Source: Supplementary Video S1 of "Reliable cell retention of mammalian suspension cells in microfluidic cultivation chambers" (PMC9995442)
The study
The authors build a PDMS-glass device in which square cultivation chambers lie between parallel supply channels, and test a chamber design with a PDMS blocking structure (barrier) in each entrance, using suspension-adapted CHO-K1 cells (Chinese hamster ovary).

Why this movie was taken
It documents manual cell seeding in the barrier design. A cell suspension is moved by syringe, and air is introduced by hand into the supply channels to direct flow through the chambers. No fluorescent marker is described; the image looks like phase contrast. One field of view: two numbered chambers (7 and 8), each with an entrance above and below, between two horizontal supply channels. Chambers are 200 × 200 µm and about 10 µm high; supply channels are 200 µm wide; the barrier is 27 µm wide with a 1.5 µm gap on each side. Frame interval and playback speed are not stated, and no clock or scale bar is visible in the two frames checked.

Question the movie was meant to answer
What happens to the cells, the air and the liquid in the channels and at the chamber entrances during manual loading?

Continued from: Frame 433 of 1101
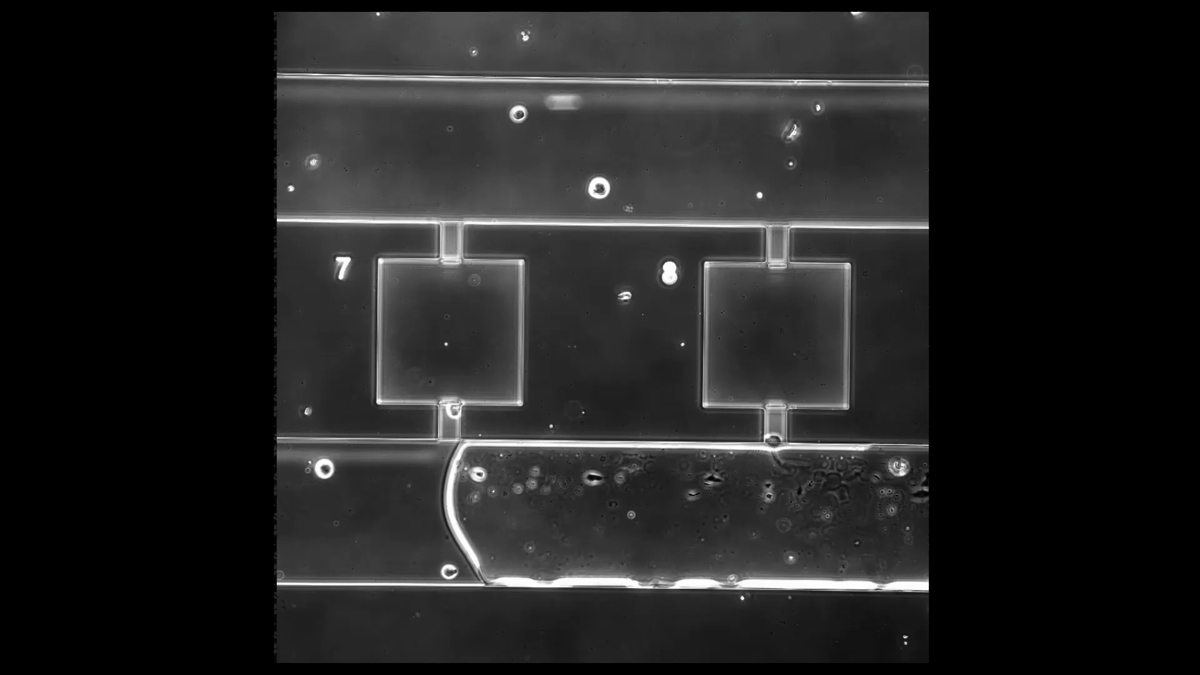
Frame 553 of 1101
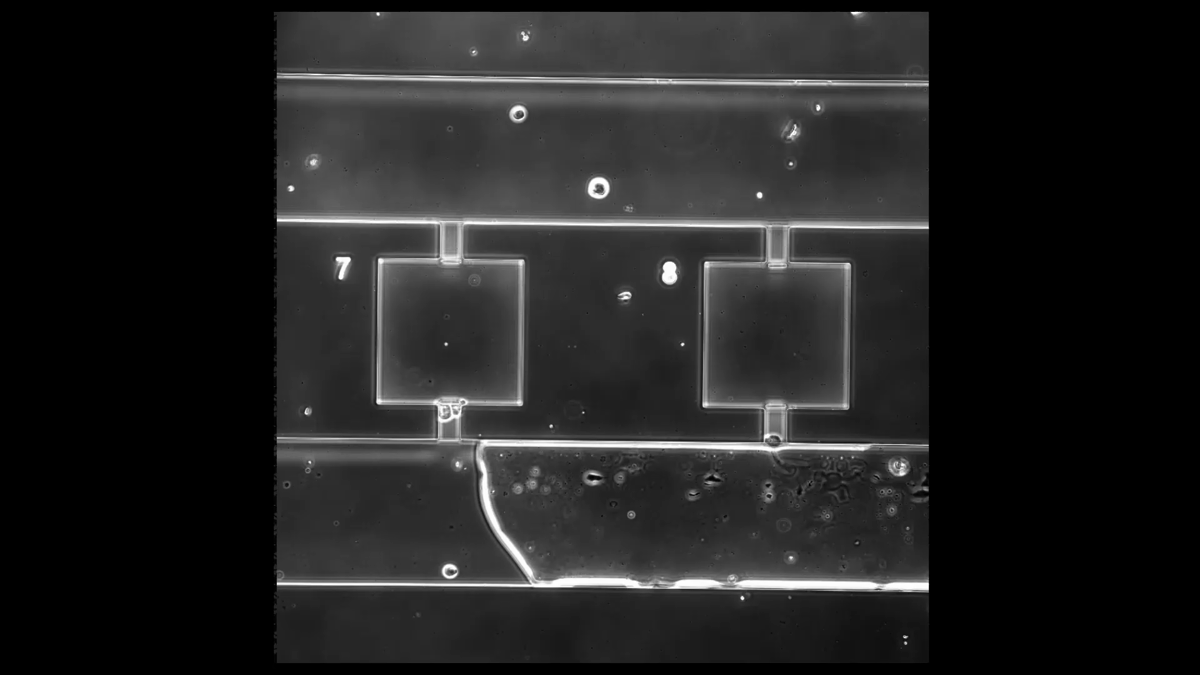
Flow into chamber 7's lower entrance now captures a second CHO cell, but the barrier stops both cells. The newcomer speeds up as it nears the mouth, as expected where flow converges, then lodges beside the first. The pair stays put, with flattened-looking outlines and a small bulge at the chamber 8-side gap. This suggests pressure is deforming them, perhaps forcing a protrusion into the gap; refraction at the barrier edge could mimic it.

The meniscus barely moves until the second cell arrives, then its far-wall edge surges and gradually slows. The two cells probably partly plug the entrance, diverting medium along the channel, although renewed hand pressure could coincide. The advancing liquid absorbs the bright-ringed droplet near entrance 7, revealing no round cell.

The far-wall cell stays still even as medium advances past it, so adhesion now seems likelier than weak flow alone. One cell crosses the upper channel early; none is visible later. Air still covers entrance 8, and both chamber interiors remain cell-free.

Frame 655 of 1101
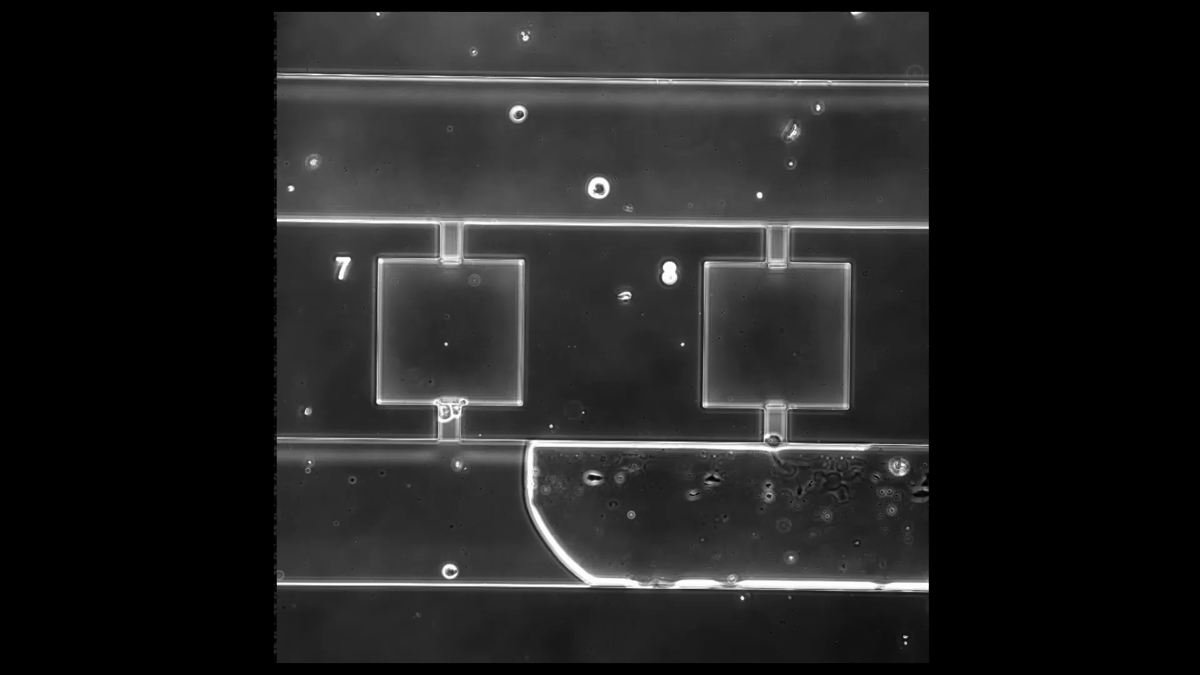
The barrier in chamber 7's lower entrance keeps holding both captured CHO cells, while medium continues along the channel. The cells stay side by side with flattened-looking outlines, and the bulge at the chamber 8-side gap persists. This fits sustained pressing against the barrier, but any further squeezing is too subtle to establish. No new cell reaches the mouth, so flow through the entrance cannot be tracked.

The meniscus keeps advancing, consistent with the cells partly blocking that exit, though continued hand pressure would also work. Its chamber-side edge moves fairly steadily, about 70 µm in all. Its far-wall edge first creeps only about 20 µm, then jumps about 50 µm as it merges with the residual wedge there. That late jump probably reflects capillary coalescence more than a sudden push.

The far-wall cell stays put, strengthening the case for adhesion, and no cells visibly travel in the upper channel. Air still covers entrance 8, its boundary persists, and both chamber interiors remain cell-free.

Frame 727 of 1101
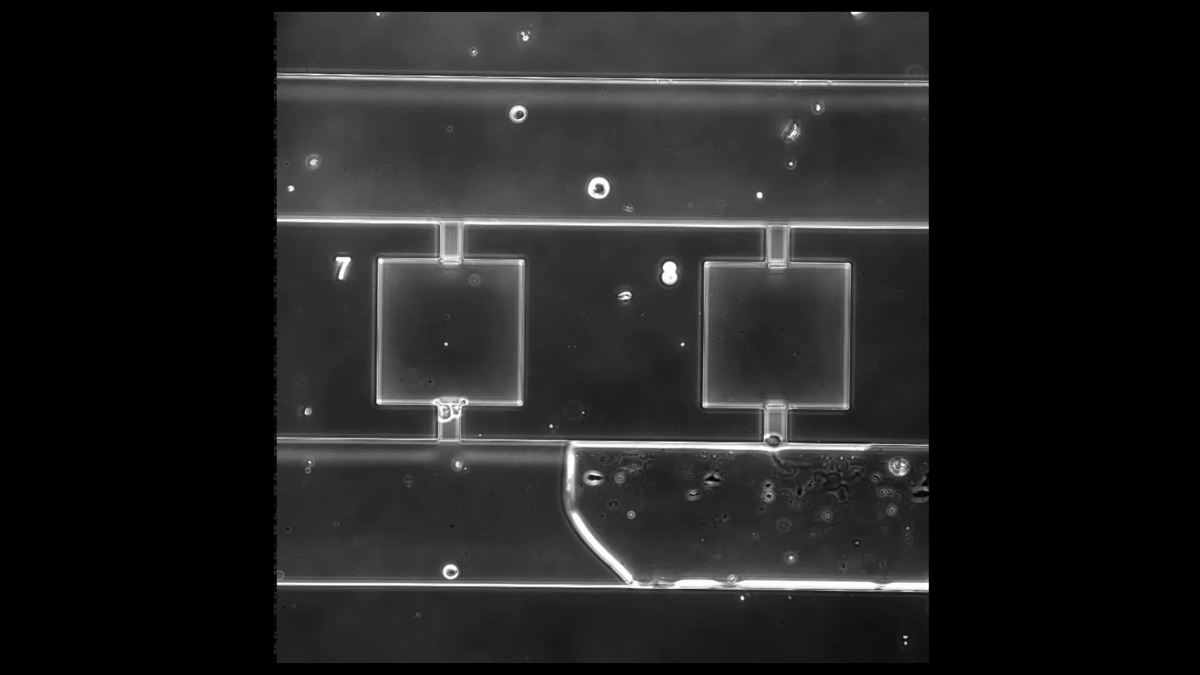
Medium keeps rewetting the lower channel, probably under a sustained weak push, while the barrier still holds the two captured CHO cells out of chamber 7. The meniscus advances about 55 µm along both walls, but the edges take turns. The far-wall edge makes most of its advance first, consuming the continuous residual wedge, then slows where that wedge becomes broken. The chamber-side edge then speeds up, after absorbing small droplets and nearing a larger one. This supports local wetting, rather than changing hand pressure alone, as the control on each edge.

Small specks upstream of entrance 7 appear to drift along the channel with the medium, but none reaches the mouth, so leakage past the trapped cells remains untested. The pair's outlines and the bulge at the gap are unchanged: any pressure across the barrier is not visibly squeezing them farther through.

The far-wall cell remains attached, and no cells travel in the upper channel. Entrance 8 stays under air, its boundary persists, and both chamber interiors remain cell-free.

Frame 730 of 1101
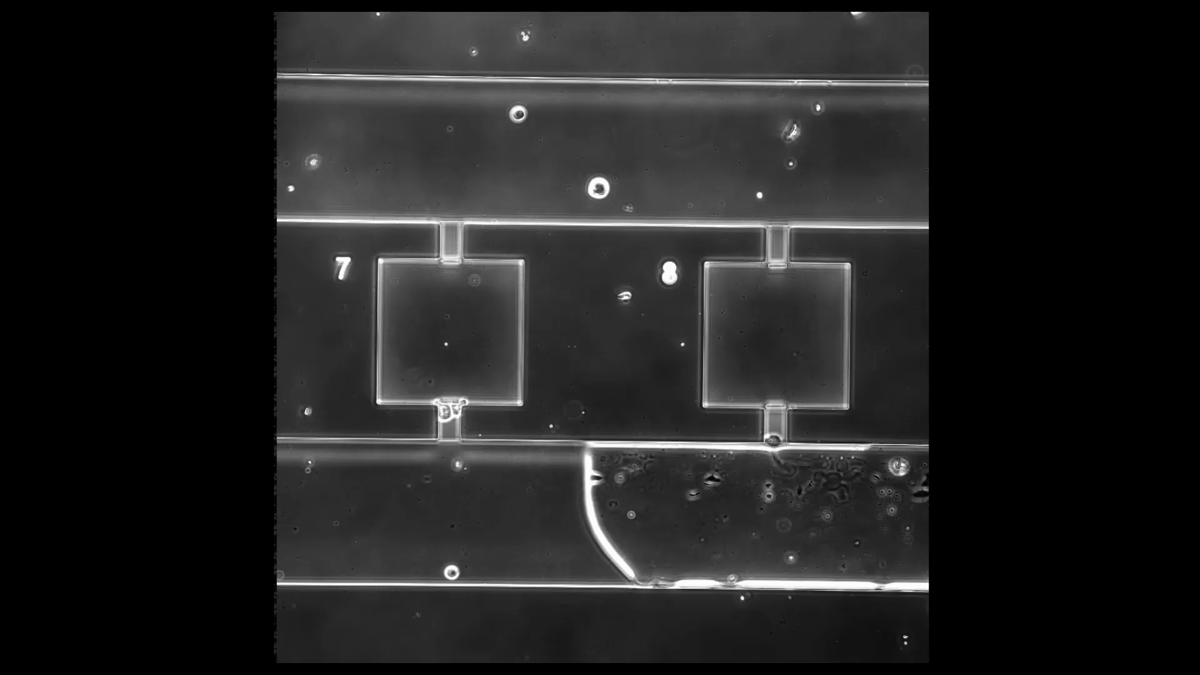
The meniscus lurches toward chamber 8 along the chamber-side wall, probably because pinned contact lines give way and liquid begins to merge with the next residual droplet. That edge gains about 25 µm in a single step between exposures, nearly half its advance over the whole previous interval, while the far-wall edge gains only a few micrometres where the wedge is broken. The interface's kink relaxes into a smooth arc against the droplet, as surface tension would produce once pinning is lost, supporting local wetting as the control on each edge.

A small drifting speck upstream of entrance 7 moves about as far, so medium behind the interface really flows forward. It travels almost parallel to the wall and does not yet reach the mouth, leaving leakage past the captured pair untested. Those two cells and their bulge are unchanged. The attached far-wall cell shifts by 1–2 µm at most, consistent with a tether that yields slightly. Both chamber interiors remain cell-free.

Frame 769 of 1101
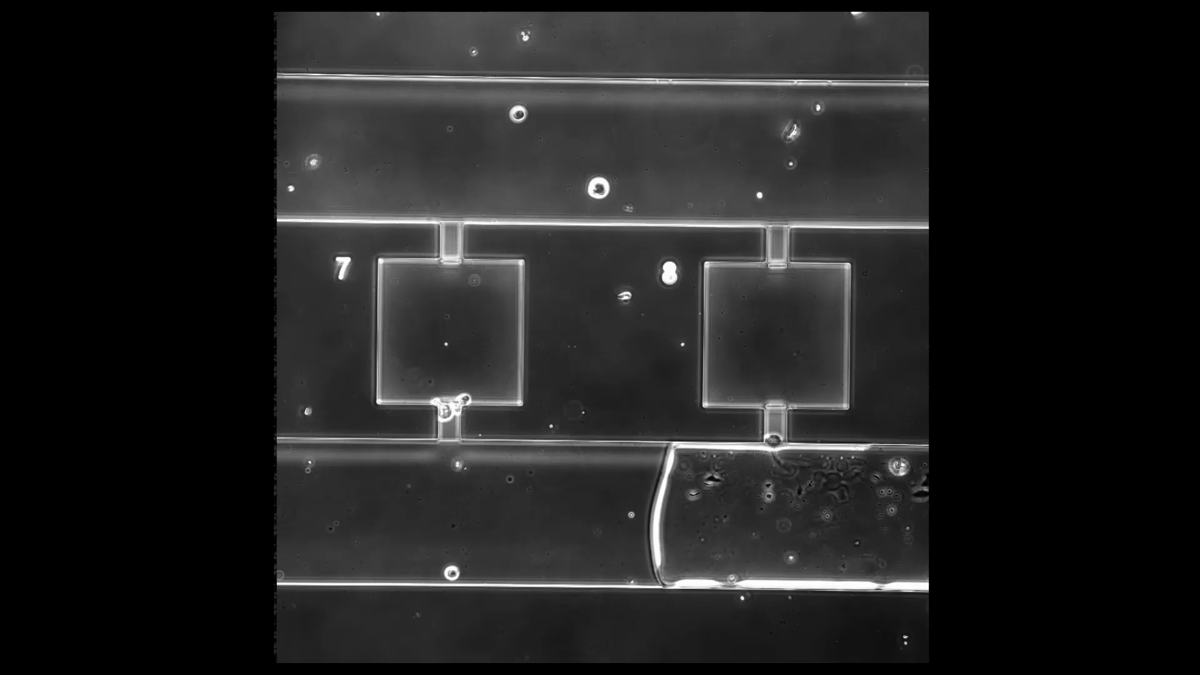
One of the two captured CHO cells is now being squeezed past chamber 7's barrier, the first visible sign of passage. The protrusion at the chamber 8-side gap held its shape at first, then grew inward from about mid-interval, while the cell part still in the entrance seems to shrink. That fits cytoplasm being forced through the gap under sustained pressure as the cell cortex, and perhaps the PDMS, yields. A pressure-driven membrane bleb is also possible. The other cell remains behind the barrier.

Continued medium flow carries a drifting speck roughly 110 µm, past mouth 7 without turning in. Flow past the trapped cells is therefore probably weak, supporting the idea that they plug the entrance.

The chamber-side edge of the meniscus advances similarly, fastest early while taking up droplets, whereas the far-wall edge gains only about 35 µm, reversing the tilt. A particle engulfed on the way stays put, as does the far-wall cell. Entrance 8 remains under air, its boundary persisting, and no whole cell is inside either chamber.

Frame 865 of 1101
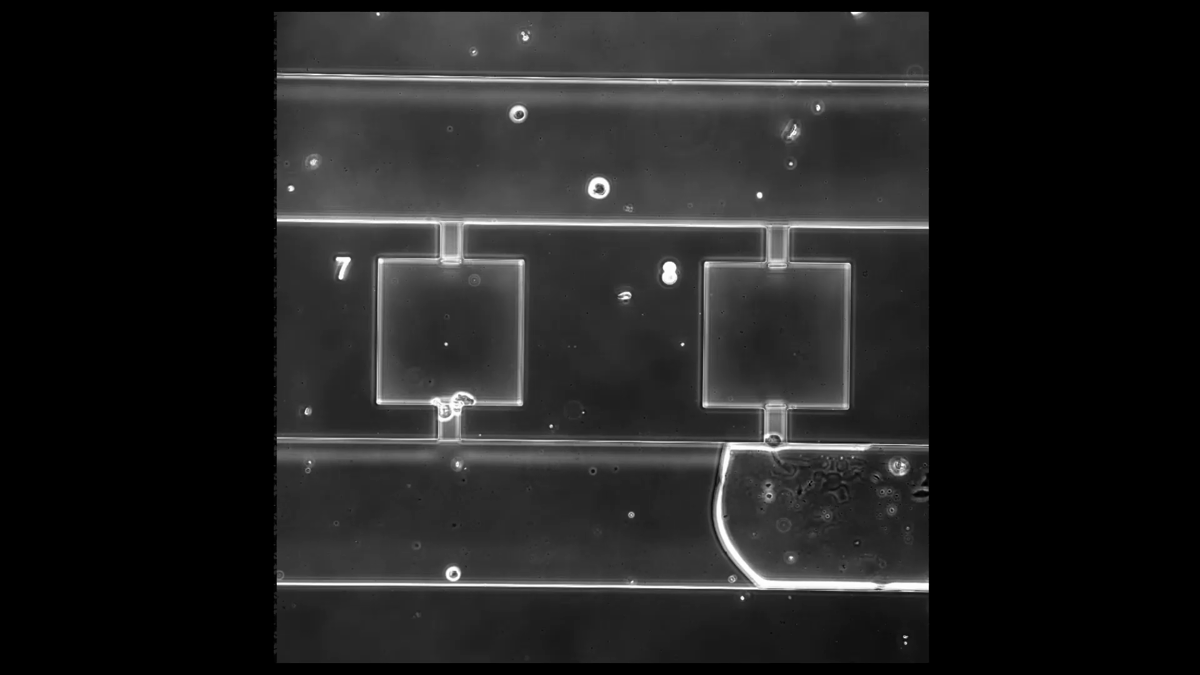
Pressure across chamber 7's barrier drives one captured CHO cell through the chamber 8-side gap, and a new cell quickly takes its place. The protrusion changes little at first, then the rest of the cell slips inward in a single step just before mid-interval, as it might once the stiff nucleus or resisting cortex yields. Its part in the entrance disappears, though a thin tail could remain in the gap. Inside, it lies against the chamber wall as a flattened, dark, granular body with a bright rim. Flattening in the 10 µm-high chamber, blebbing or membrane damage could each explain that look. The other captured cell still blocks the second gap.

Late in the interval a cell streaks along the chamber-side wall, curves into entrance 7 and lodges in the vacated place. This capture shows that opening one gap restored inflow. The granular body then settles back over the gap, as expected if the newcomer weakens the inflow beneath it.

The meniscus advances about 125 µm along the far wall, including an early 50 µm jump as it absorbs residual liquid, but only about 75 µm on the chamber side. The far-wall cell yields by about 2 µm. Entrance 8 remains under air, and chamber 8 stays cell-free.

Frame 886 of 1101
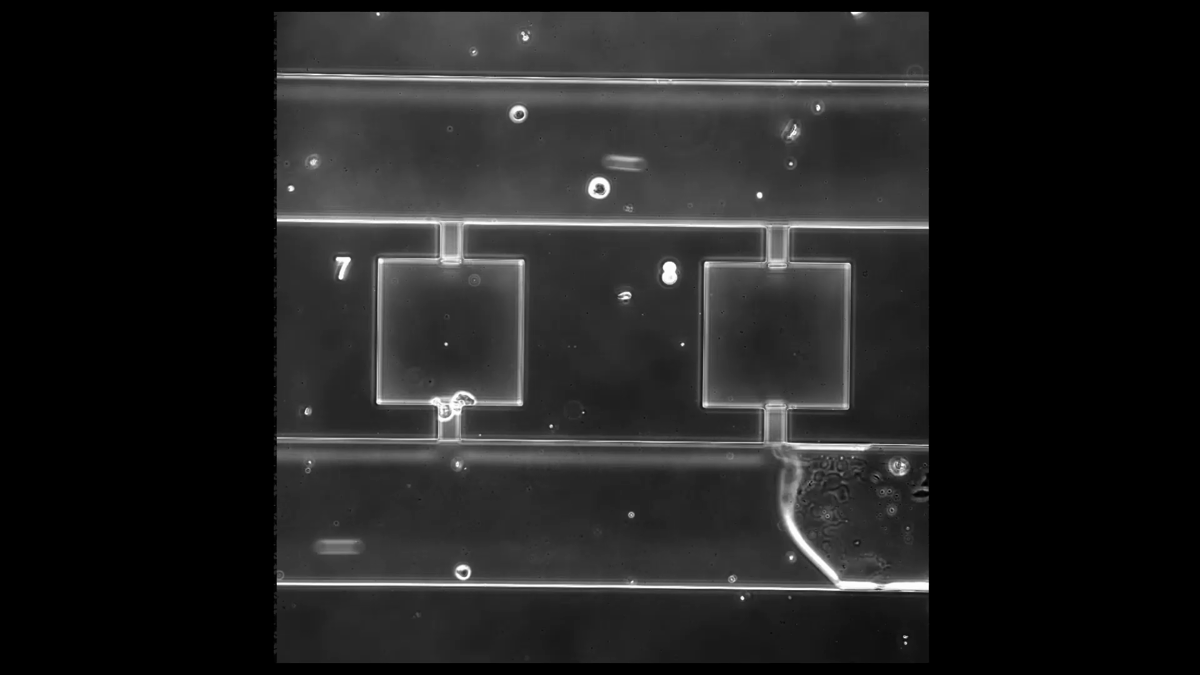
A stronger push probably now drives both channels, and returning medium has rewetted chamber 8's lower entrance. The far-wall edge of the meniscus accelerates first, gaining about 110 µm in all. The chamber-side edge then leaps about 60 µm as it takes in residual wall liquid and crosses the mouth, its smeared outline showing it was still moving. In that same exposure the granular, cell-sized body leaves entrance 8, and a hook-shaped smear runs from the mouth toward the moving interface. The interface probably dragged the lodged cell out by surface tension, although a dissolving meniscus could blur in a similar way. Chamber 8 is therefore open to flow, though still cell-free.

In the upper channel a cell streaks past chamber 7 toward chamber 8. Another appears late in the lower channel, upstream of entrance 7. At the same time, the attached far-wall cell slides about 12 µm downstream, its tether probably yielding to higher shear. The two cells now behind chamber 7's barrier, the older one and the newcomer, show no further passage, so both resist this brief surge.

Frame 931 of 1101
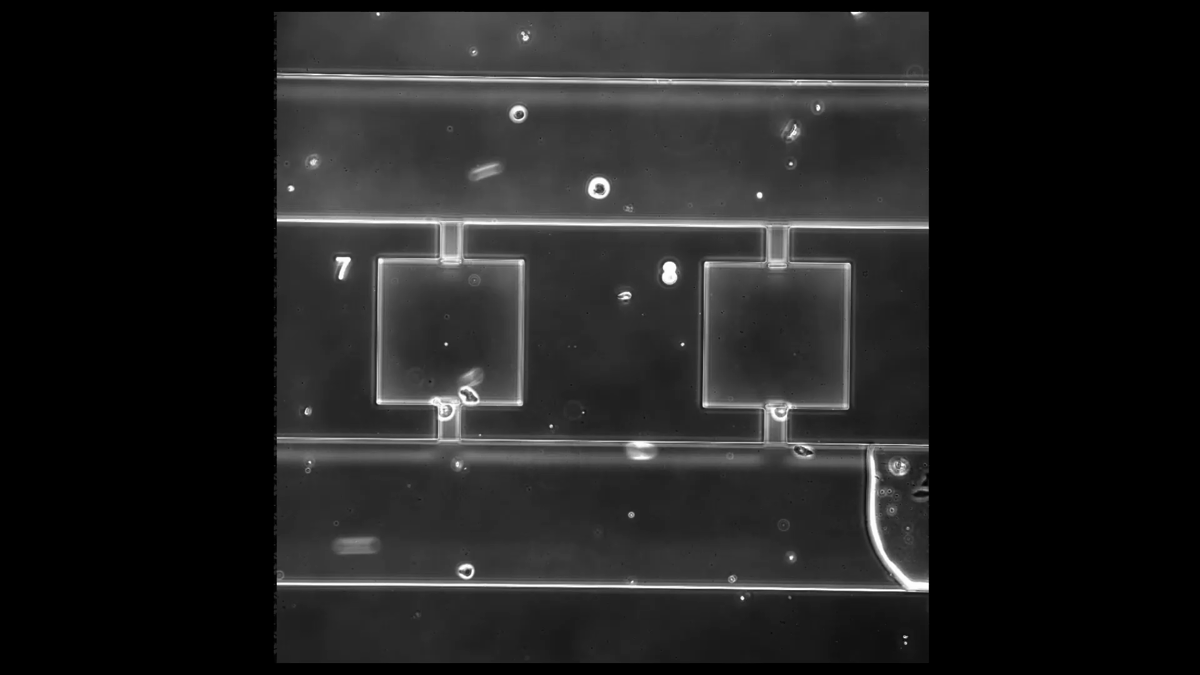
Medium now crosses both chambers from the lower to the upper channel, and chamber 7 receives its first free cell. The body pulled from entrance 8 comes to rest on the channel wall just beyond the mouth as a dark, spindle-shaped object, so it was a cell or its remnant, possibly shrunken or injured. A lower-channel cell then turns into mouth 8 and lodges behind the barrier's downstream gap. Cells in the upper channel veer away from the chamber side near each upper entrance, as expected if liquid leaves there.

At barrier 7, the newest captured cell clears the downstream gap late in the interval: its place in the entrance empties as a blurred, cell-sized object moves inward. It was held far more briefly than the first cell to pass, probably because the push is stronger. The first cell's granular body stays inside but swings away from the opened gap, as a jet of inflow would make it do. The older captured cell still blocks the other gap. While both gaps were plugged, a cell travelling along the wall passed this mouth without entering.

The meniscus advances about 100 µm as residual droplets merge. The attached far-wall cell slips about 4 µm and looks pointed on its upstream side, suggesting its tether is under strain. Chamber 8's interior remains cell-free.

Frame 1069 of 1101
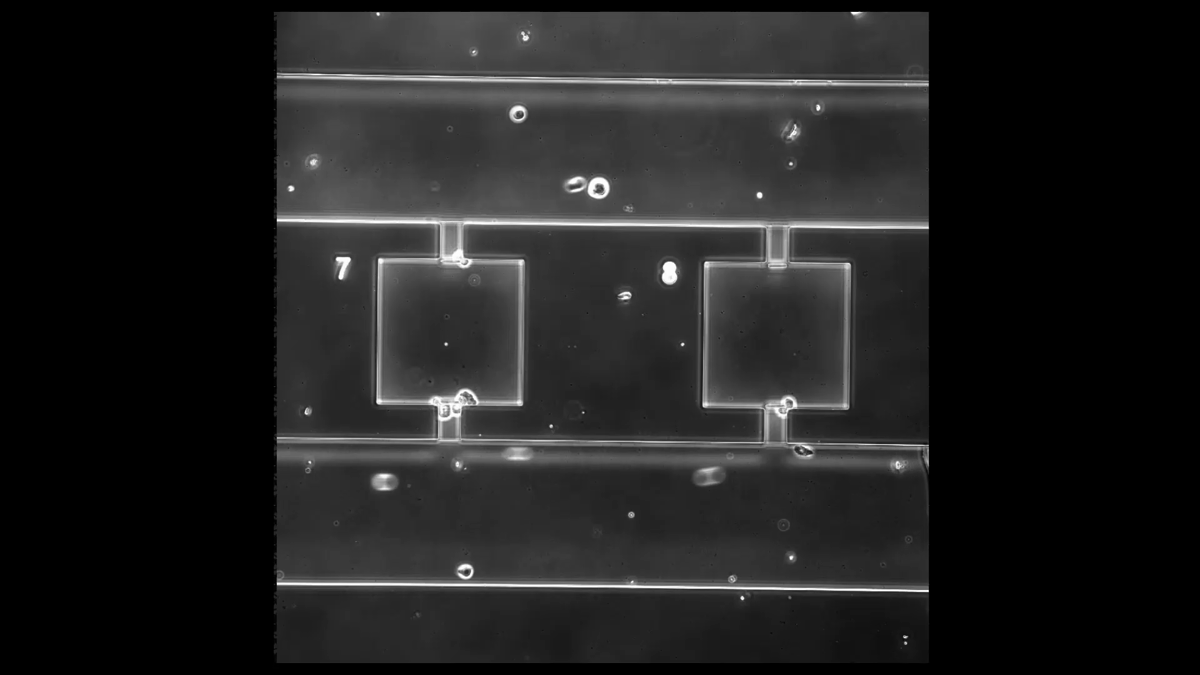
Medium flow is now pushing CHO cells right through chamber 8, and the cells themselves act as valves. Two cells first plug both gaps of its lower barrier, and a cell in the lower channel slows more than tenfold. When one squeezes through the upstream, chamber 7-side gap, that channel cell speeds up and the freed cell crosses the chamber. It halts near the exit once the next cell plugs the gap, and moves again when that one breaks through. Most lower-channel flow therefore probably drains through chamber 8, though hand pressure could also vary. Three cells pass this gap, cross, squeeze past the upper barrier and emerge in the upper channel, the last one quickly. The chamber ends empty apart from a bulge from the cell holding the downstream gap. Passage shows that cell cortex, and probably soft PDMS, yield; one transiting cell looks lobed, so damage is possible.

In chamber 7, the free cell keeps a bright outline as it crosses, then lodges in the upper gap and stays. Another cell plugs the lower downstream gap, and the granular body settles back over it as a dome, as expected if inflow weakens.

A streak tilting toward mouth 8 shows another cell being drawn in. The meniscus advances slowly, and air is almost out of view.

